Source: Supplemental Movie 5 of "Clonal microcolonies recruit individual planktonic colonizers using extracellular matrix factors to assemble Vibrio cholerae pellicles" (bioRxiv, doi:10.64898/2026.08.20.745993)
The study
The authors image living V. cholerae in thin liquid layers to learn how single cells join a pellicle, a bacterial community at the air-liquid interface. They test the roles of Type IV MSHA pili, vibrio polysaccharide (VPS, a matrix polymer on the cell surface) and the secreted adhesins Bap1 and RbmC.

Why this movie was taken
It is part of a comparison of single cells of different genotypes already at the liquid surface. Left panel: wild type (WT). Right panel: ΔvpsL, which cannot make VPS. Cells are labelled with the red fluorescent protein mScarlet-I, shown in white on black; it marks cell bodies, not VPS, pili or adhesins. The view is the plane of the interface, by spinning disk confocal with a 60x objective and extra magnification, probably after about 1 h of static culture. Recording was at about 33 frames per s; the file has 500 frames and the printed clock runs from 0 to 14 s. Scale bar 5 µm.

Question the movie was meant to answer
How do individual WT and ΔvpsL cells at the air-liquid interface behave over several seconds, and do the two genotypes differ?

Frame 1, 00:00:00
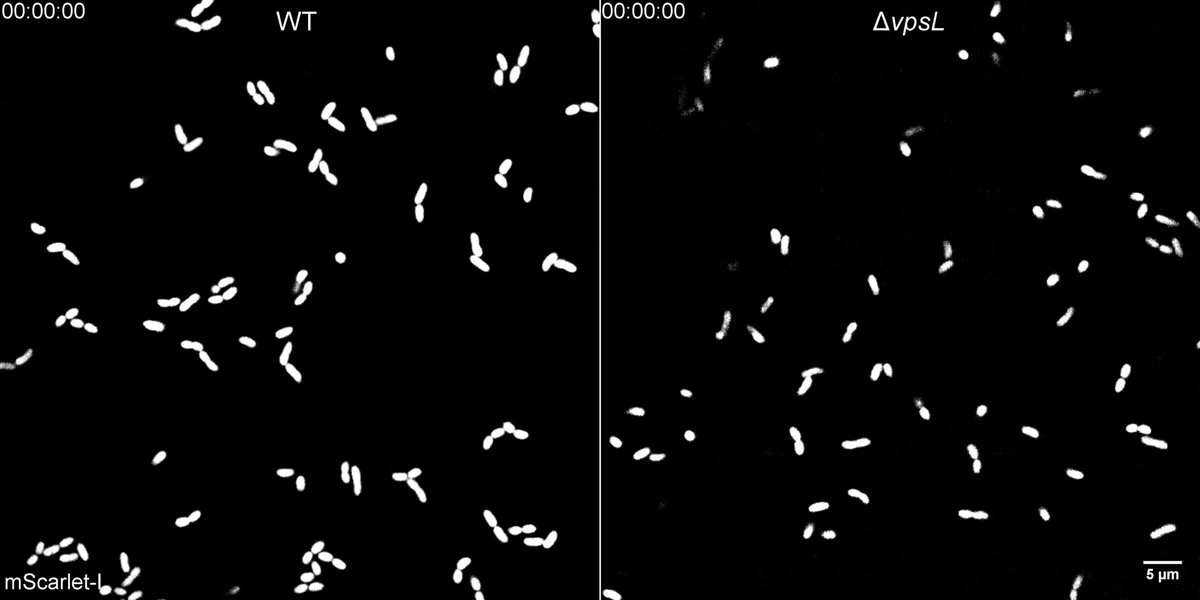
The system is a population of *Vibrio cholerae* at the air-liquid interface, at the stage when single cells must stay at the surface before a pellicle can form. Each cell is a short, curved rod that, from other work, swims with one polar flagellum and carries retractable MSHA pili that can touch and grip surfaces. VPS coats the cell, and the secreted adhesins Bap1 and RbmC bind this matrix to surfaces. VpsL is needed to make VPS, so the mutant tests whether the polymer changes how a cell is held at the interface; pili, VPS and adhesins are all invisible here.

At the start, WT cells are almost all evenly bright and sharp along their length, so they lie flat in one plane. Many sit in pairs, bent end-to-end chains or groups of a few cells, probably daughters that stayed together after division, though cells that met at the surface would look similar. ΔvpsL cells also reach the interface, and many lie flat, often singly or in pairs. Others are dim or blurred, or bright at one end and faint toward the other or in an attached partner, suggesting that they tilt out of the plane or move during the exposure. One frame cannot separate these, nor show whether either genotype is mobile.

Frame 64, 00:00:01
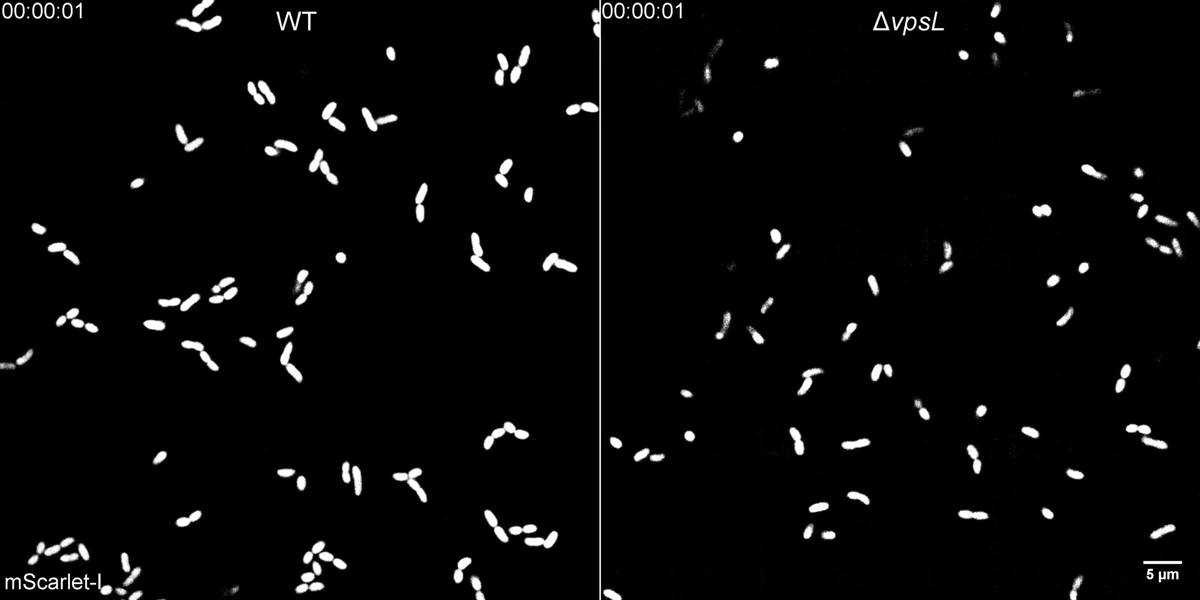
Wild-type cells are held firmly at the interface: over nearly two seconds singles, pairs and chains keep their places and angles, whereas Brownian motion would visibly jostle free cells of this size. The one exception is a WT rod that rocks by about 10° around one nearly fixed end. Most ΔvpsL cells are held too, so VPS is not strictly required for attachment, but a mobile minority appears. In a few pairs one cell swings about its partner; a single cell drifts about 6 µm to a neighbouring group; one leaves the focal plane, and another arrives in the upper left, brightening within 0.2 s, and stays in the plane while drifting about 2 µm.

Near the lower-left group, a mutant swims through the plane for about 1.5 s at roughly 30 µm/s, doubles back abruptly on its own path, curves through an arc and leaves. Speed and reversal mean flagellar swimming, and fit the run-reverse-flick pattern known for free *V. cholerae* (PMC8478464).

The dim and half-bright ΔvpsL cells stay put, which favours stable tilt over motion blur. Perhaps without VPS some cells are gripped at one point, possibly by pili, leaving the rest free to pivot, but the tether is invisible.

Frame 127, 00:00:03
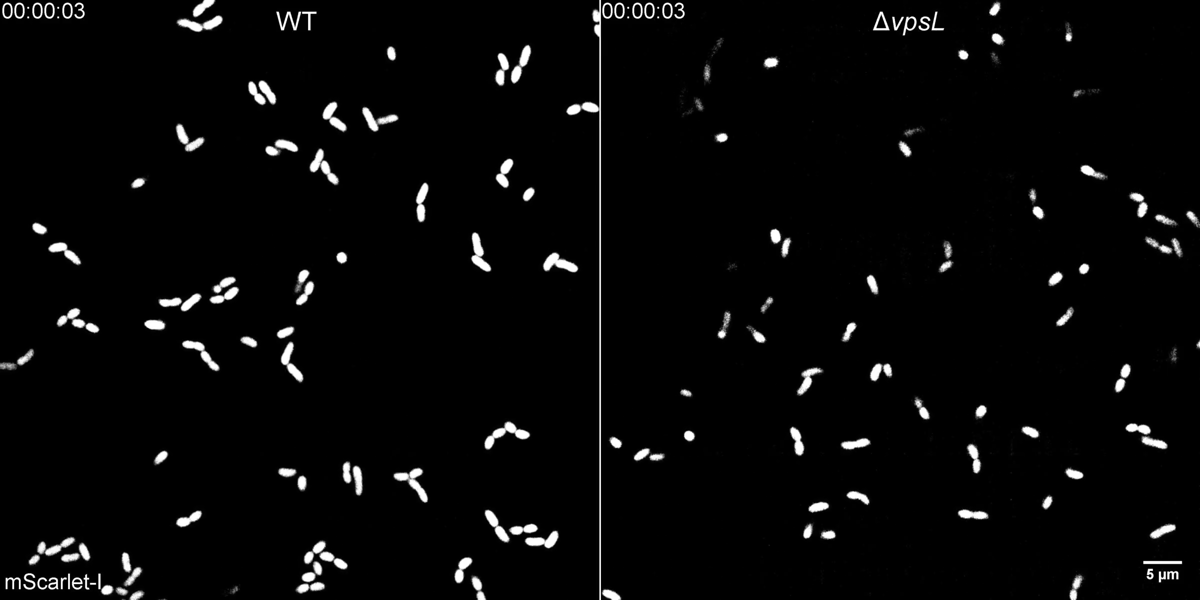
The WT population stays immobilised for a further second and a half, while more ΔvpsL cells prove loosely held. The WT changes are few: one single cell turns in place by nearly 30° close to the end, and one rod keeps rocking by 10-15° about one end, so WT grip is strong but not perfectly rigid.

Among the mutants, one pair shows the pivot best: one cell keeps its place while its partner sweeps roughly 100° around it, then dims as it tips out of the plane. Another single rotates on the spot. Both fit attachment at one point, probably through a pilus or pole, with VPS in WT perhaps adding contacts that stop rotation. The mutant that arrived in the upper left glides another 2 µm at about 1 µm/s, far slower than swimming, so it may be drifting or weakly tethered. Even mutants that keep their places jiggle more than WT: nearly half do so visibly, against one or two WT cells.

Exchange with the liquid also continues. A cell drifting up to the right-hand group dims, recovers, then fades against it. Two others cross open space on curved paths of 12-15 µm in under 0.4 s, about 40 µm/s, so they are passing swimmers.

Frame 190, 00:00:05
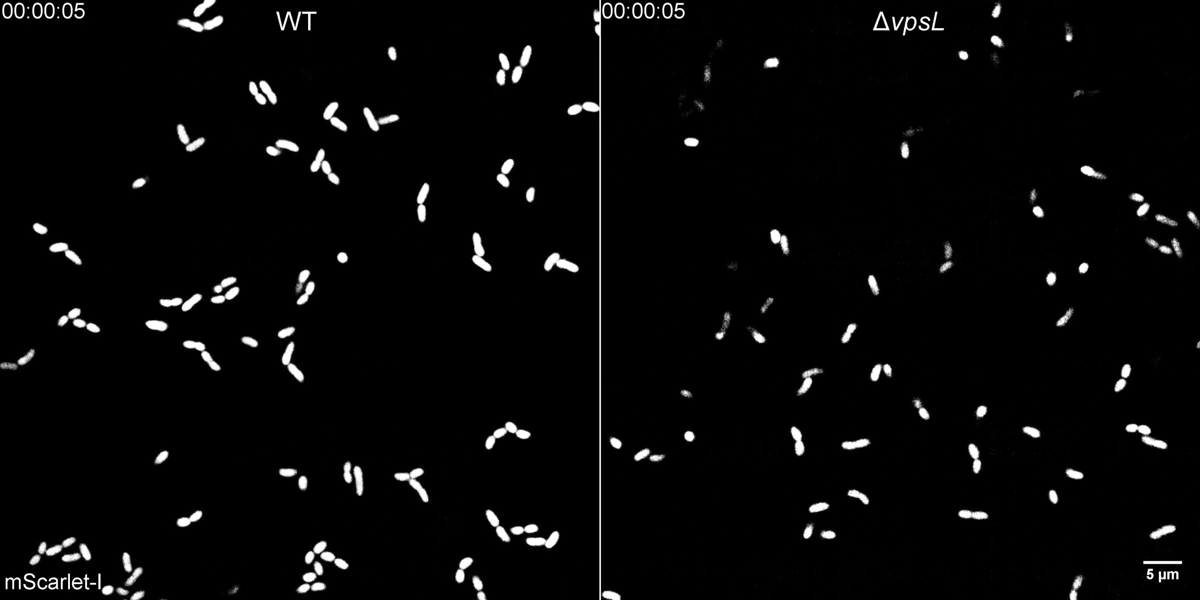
ΔvpsL cells keep exploring the interface while WT cells stay locked in place, so the difference is one of freedom to move after arrival. The mutant that arrived in the upper left slides about 4 µm, covering over half of that in the first 0.6 s, then slows to roughly 1 µm/s while also turning. It stays bright, so it moves along the interface without leaving the plane. The slowing could mean a new contact or a pilus drawing taut, but fading drift or weak swimming would look the same.

Several other mutants reorient with little travel: two single cells turn on the spot, and the bright cell of one pair rocks back and forth beside its dim partner. Reversal suggests a loose hinge jostled by thermal motion rather than steady, flagellum-driven rotation. Three mutants cross the plane at 30-60 µm/s, one covering nearly 20 µm in a third of a second, so they are swimmers that pass without being caught.

In WT, the single cell that had turned swings back to its original angle about 0.7 s later and then holds it, as if it switched briefly between two positions on an elastic or two-point hold. One rod still rocks; pairs and chains stay fixed. VPS therefore probably restrains pivoting, directly or through bound adhesins.

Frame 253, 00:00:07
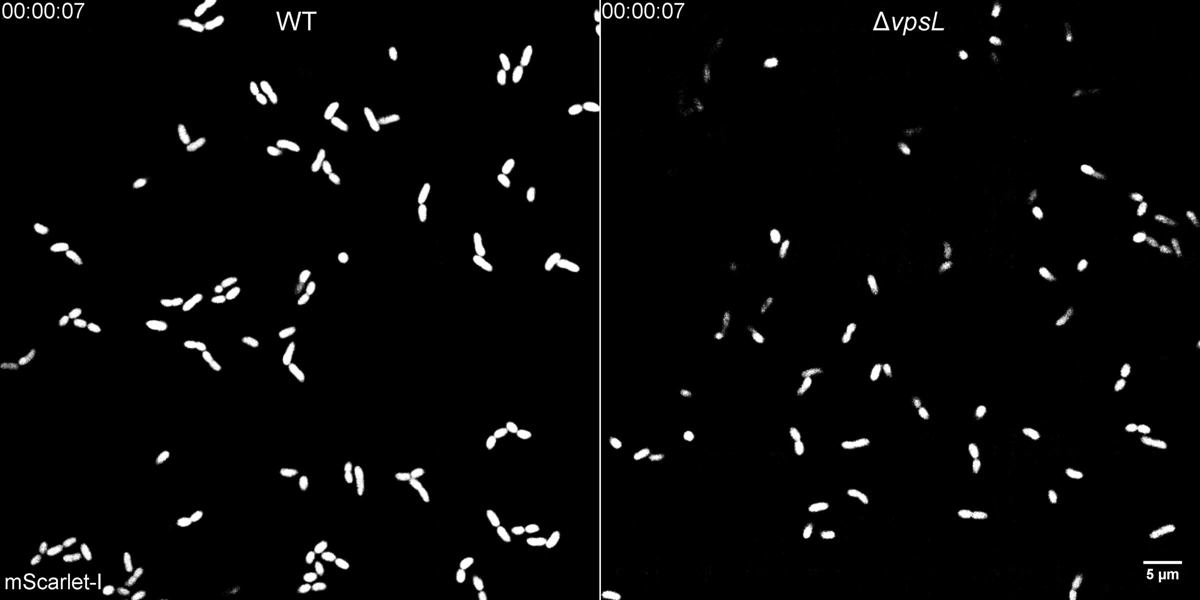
ΔvpsL cells are still being exchanged between the liquid and the interface, while the WT population stays locked, with no travel and only the one rod rocking slightly.

The upper-left mutant slides about 2 µm more, then dims almost completely within 0.2 s. It does not clearly leave: a faint spot keeps creeping from the same place and briefly brightens, so the cell probably hangs just below the plane, by a slack contact or by chance. At the right-hand group, a cell appears beside two residents within about 0.1 s, stays dim for over half a second, then brightens and slides about 2.5 µm to rest against the next cells. It probably came up from the liquid and was passed from one contact to another, though a cell that faded there earlier could have returned.

Elsewhere one mutant swims a 37 µm curved path in 0.9 s, about 43 µm/s, and two others cross more briefly at 40-60 µm/s, which means flagellar swimming rather than drift or thermal motion.

Another mutant turns and lengthens in view, so it probably tips flatter while anchored, and the rocking pair swings again. VPS thus appears to limit both pivoting and escape.

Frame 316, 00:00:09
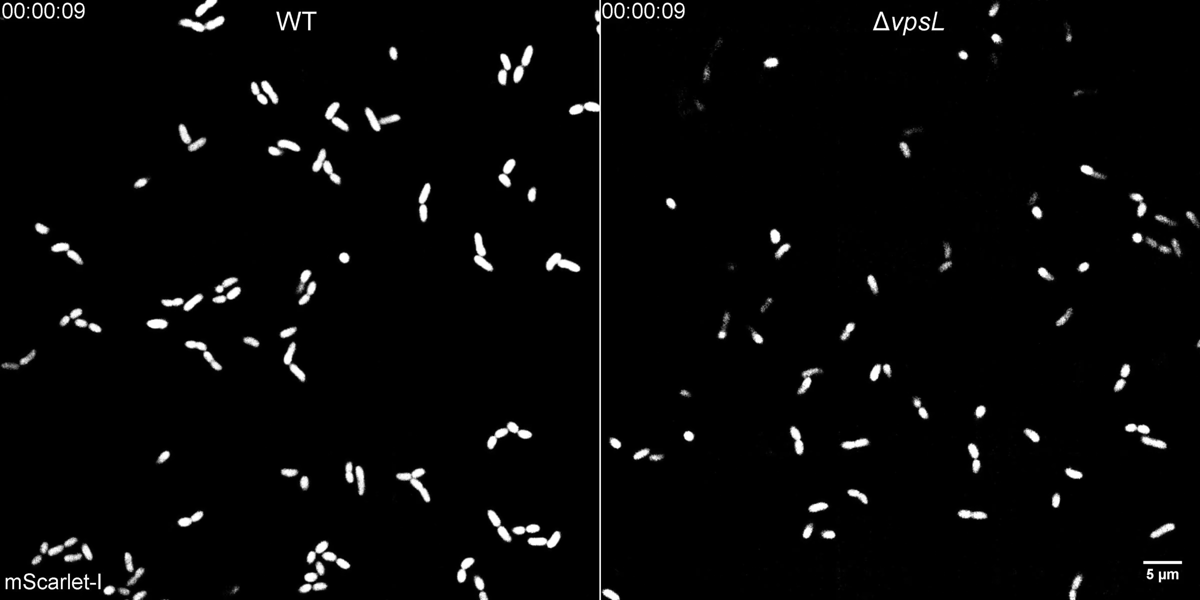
The clearest event is a ΔvpsL cell returning to the interface without becoming fixed. In the upper-left area, the mutant that had dimmed just before becomes bright and sharp again within about 0.3 s, after roughly a second spent mostly out of the plane. Faint glints bridge the gap at nearly the same spot, so it is very probably the same cell rather than a new arrival: it dipped below the surface and came back, as expected of a long, slack tether or of a cell lingering close by. It then slides about 3 µm at 2-3 µm/s while its long axis rocks back and forth. That is far slower than swimming, so the cell is loosely attached, perhaps by a pilus, or drifting along the surface. Arrival and firm grip are thus separate steps, and without VPS this cell has completed only the first.

Already settled mutants still pivot: in a pair just inward of it, one cell stays put while its partner swings by tens of degrees late in the interval. Most other mutants keep their places, though many jiggle. No swimmer crosses the plane this time. Apart from the rocking rod, WT singles, pairs and chains all stay fixed, consistent with VPS helping to convert contact into rigid attachment.

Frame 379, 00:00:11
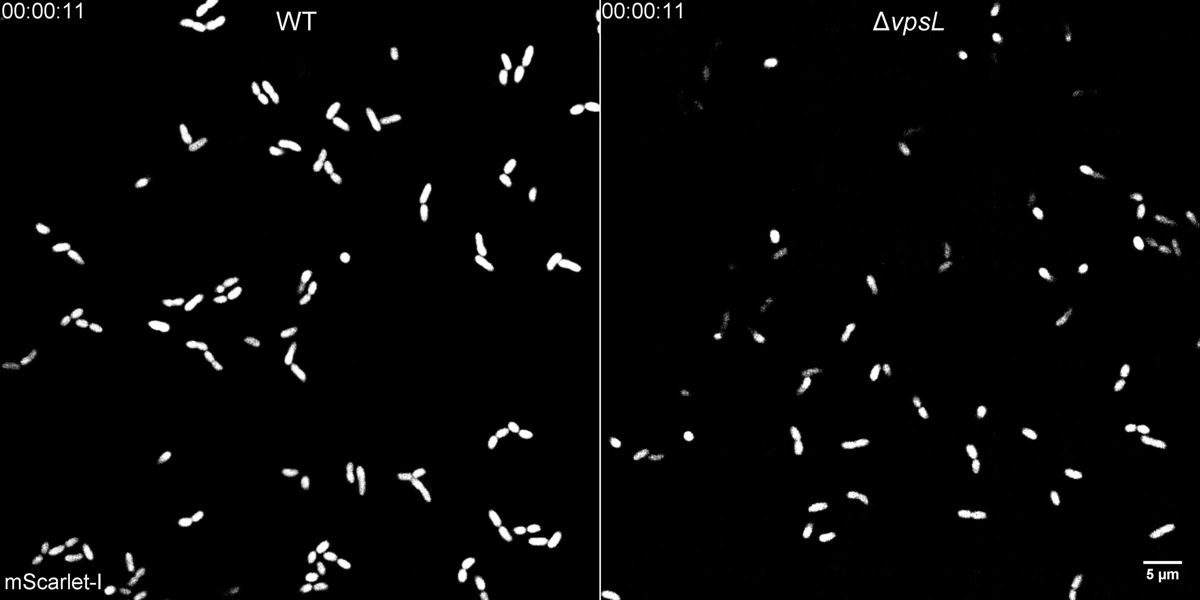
The loosely held ΔvpsL cell in the upper left fails to become fixed and drops from the interface, about 10 s after it first arrived and after one dip below the plane. It shifts only about 0.6 µm in the first half-second, then travels 7 µm inward, speeding up from about 4 to 8 µm/s, still far below usual swimming speed. On the way its outline shortens from a rod to a near-circle, so the cell probably tips end-on, and within the next 0.1 s it is gone from view. This order fits a weak contact giving way, with one pole perhaps letting go last. Slow drift or weak flagellar thrust close to the surface could look the same.

In the neighbouring pair, the anchored mutant holds its place while its partner dims, partly recovers and dims again, so the hinge also lets it tip in depth. At the right-hand group, the cell that joined about 5 s ago changes from a compact spot to a longer outline, probably lying flatter; it has stayed, so arrivals without VPS do not always fail. A lower single mutant starts to turn where it sits. Most other mutants keep their places. WT cells stay fixed except for the rocking rod, consistent with VPS making lasting, rigid attachment more likely.

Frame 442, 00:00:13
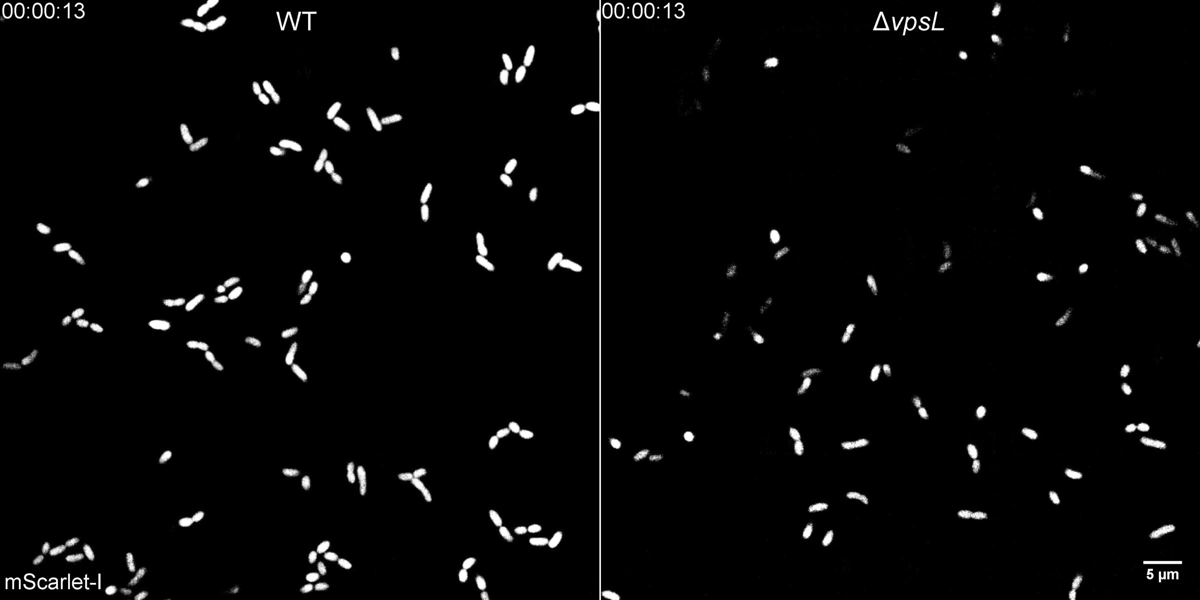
ΔvpsL cells keep making loose, shallow contacts as the recording nears its end. A cell comes into the plane on the left of the mutant population, beside the bright-and-dim pair, first faint and then bright within about 0.3 s. It emerges a few micrometres from where the previous visitor had vanished a fraction of a second before, so it may be that cell resurfacing. It slides nearly 5 µm outward over 1.2 s, away from the pair, so landing near neighbours does not ensure capture. It then dims sharply beside a faint resident that has been there throughout, and the two overlap, so it has probably tipped or sunk rather than left at once.

Settled mutants still hinge. In a pair toward the right, one cell holds while its partner flips through about 110° in 0.6 s, then holds the new angle, which suggests a jump between two resting positions rather than free spinning. A lower single cell turns by about 45° on the spot, and the bright cell of an upper pair fades in place, probably tipping down while anchored.

Bright WT singles, pairs and chains remain fixed, apart from the one rod that rocks. Both genotypes therefore reach and hold the interface, but VPS probably makes the hold more rigid and lasting; the contacts themselves remain unseen.

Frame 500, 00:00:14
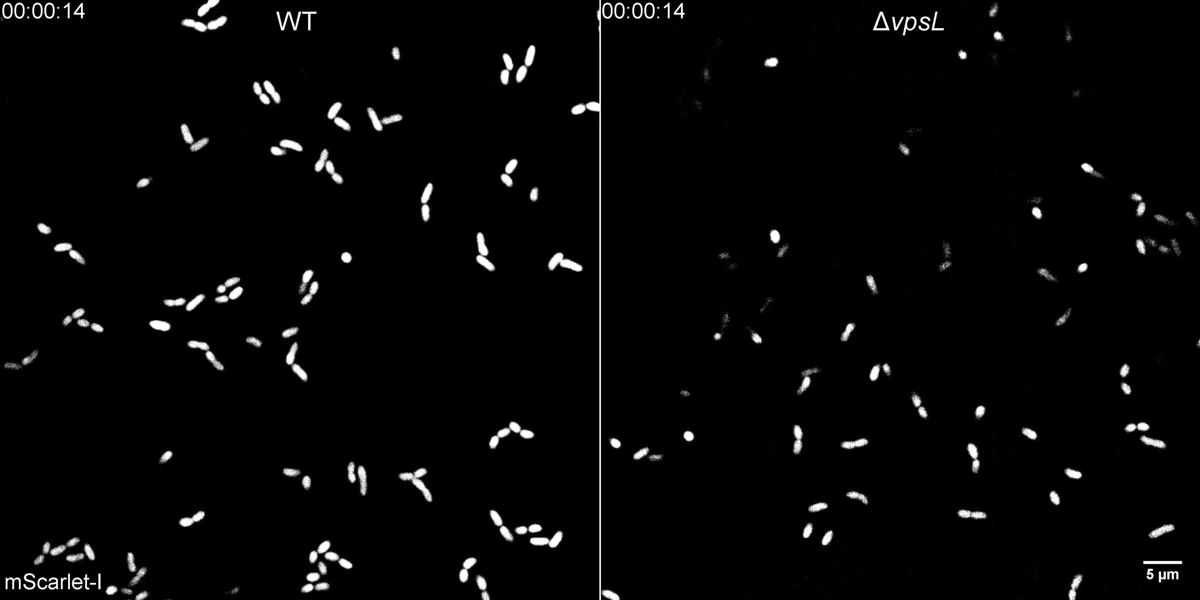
ΔvpsL cells end the recording still hinging and tipping out of the plane, while WT singles, pairs and chains hold their positions and angles, with only one rod rocking slightly about one end. The clearest mutant change is in a single bright cell inward of the right-hand group. It holds for about half a second, then turns by tens of degrees and dims within about half a second, ending as a faint but longer outline less than a micrometre away. It probably lost a contact and sank slightly while still loosely held, since a freed cell would likely have drifted farther.

In the bright-and-dim pair on the left, the dim partner swings about 30° and fades beside its fixed neighbour. The visitor that had dimmed near that pair comes back: it brightens again, slides about 2 µm clear of the faint resident beside it, then dims once more without disappearing, so its hold, if any, is slack. The bright cell of the upper pair, which had faded, also recovers in place, so tipping runs both ways.

No clear new arrival or swimmer appears. VPS thus seems dispensable for reaching the interface but important for rigid holding; whether it acts through Bap1 or RbmC cannot be seen here.

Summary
*V. cholerae* must stay at the air-liquid interface after arriving there before it can build a pellicle. From 0 to 14 s, WT cells lay mostly flat as singles, pairs and bent chains and kept their arrangement. Two cells were exceptions: one single turned by nearly 30° near 3.6 s and swung back 0.7 s later, and one rod rocked by 10-15° about one end throughout. The whole WT population shifted together by 0.8 µm, and no WT cell was seen to arrive, swim past or leave.

Most ΔvpsL cells also stayed, so neither attachment nor persistence over seconds strictly requires VPS. Their hold was looser, however. About half of the bright resident mutants that could be tracked throughout jiggled clearly more than WT, with a median excursion near 50 nm against under 20 nm. A minority rotated, slid a few micrometres, or swung around a fixed partner. Some came and went, including one that landed near 1 s, slid, dipped out of the plane for about a second near 7 s, returned and dropped away near 11 s. Others swam through at 27-61 µm/s, all before about 7 s. Pivoting and tipping continued to 14 s.

VPS therefore probably adds or stiffens contacts after arrival, perhaps with Bap1 or RbmC, whose shared domain binds VPS (PMC10102183). Pili may supply the remaining point-like hold, but none of these molecules is visible. In another movie of the study, with a truncated Bap1 added, no cell lacking both MSHA and VPS kept its place, which fits. Gradual dimming in both panels may include bleaching or focus drift, so slow fading alone does not prove tipping.

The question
The genotypes differ. WT cells are nearly immobile relative to one another, whereas ΔvpsL cells range from fixed to jiggling, pivoting, sliding and visiting. The stills show this well: a mutant absent at 0 s is bright in the upper left at 3 s, too dim to see at 7 s, bright again at 9 s and gone at 11 s, while WT pairs and chains match throughout. Between 11 and 13 s a mutant pair changes angle by about 110°, but WT pairs do not.

The movie answers clearly how these cells behave over seconds, but only partly how general the difference is. It shows one field per genotype, without complementation or longer residence times. It cannot show how VPS acts.

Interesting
1. Some mutant pairs combine a fixed cell with a swinging partner. The two cells may differ in pili, adhesins or pole age, or only one may touch the interface. The motion is clear; the cause is a guess. Labelling pili in ΔvpsL and in ΔvpsL lacking MSHA, while tracking pole age, would test it.

2. WT cells more often form bent chains and groups, while mutants are more often single or paired. VPS might retain daughters, or firm attachment might give them time to accumulate. Confidence is moderate, since local density also differs. Following divisions from the first landing, with counts across many fields, would separate these.

3. WT cells drift together by 0.8 µm at a steady rate, while fixed mutants shift by only about 0.1 µm. WT cells might sit in a connected surface film, but stage or liquid drift is equally plausible, so confidence is low. Tracer beads at the interface and on the dish, with VPS staining, would distinguish these.

4. About ten swimming passes cross the ΔvpsL plane in the first 7 s, none later, and none cross the WT plane. Without VPS more cells may remain motile near the surface, but a different number of cells in the liquid, focus drift or an effect of the light could explain it. Repeat fields, with swimmers counted against culture density and light dose, would tell.

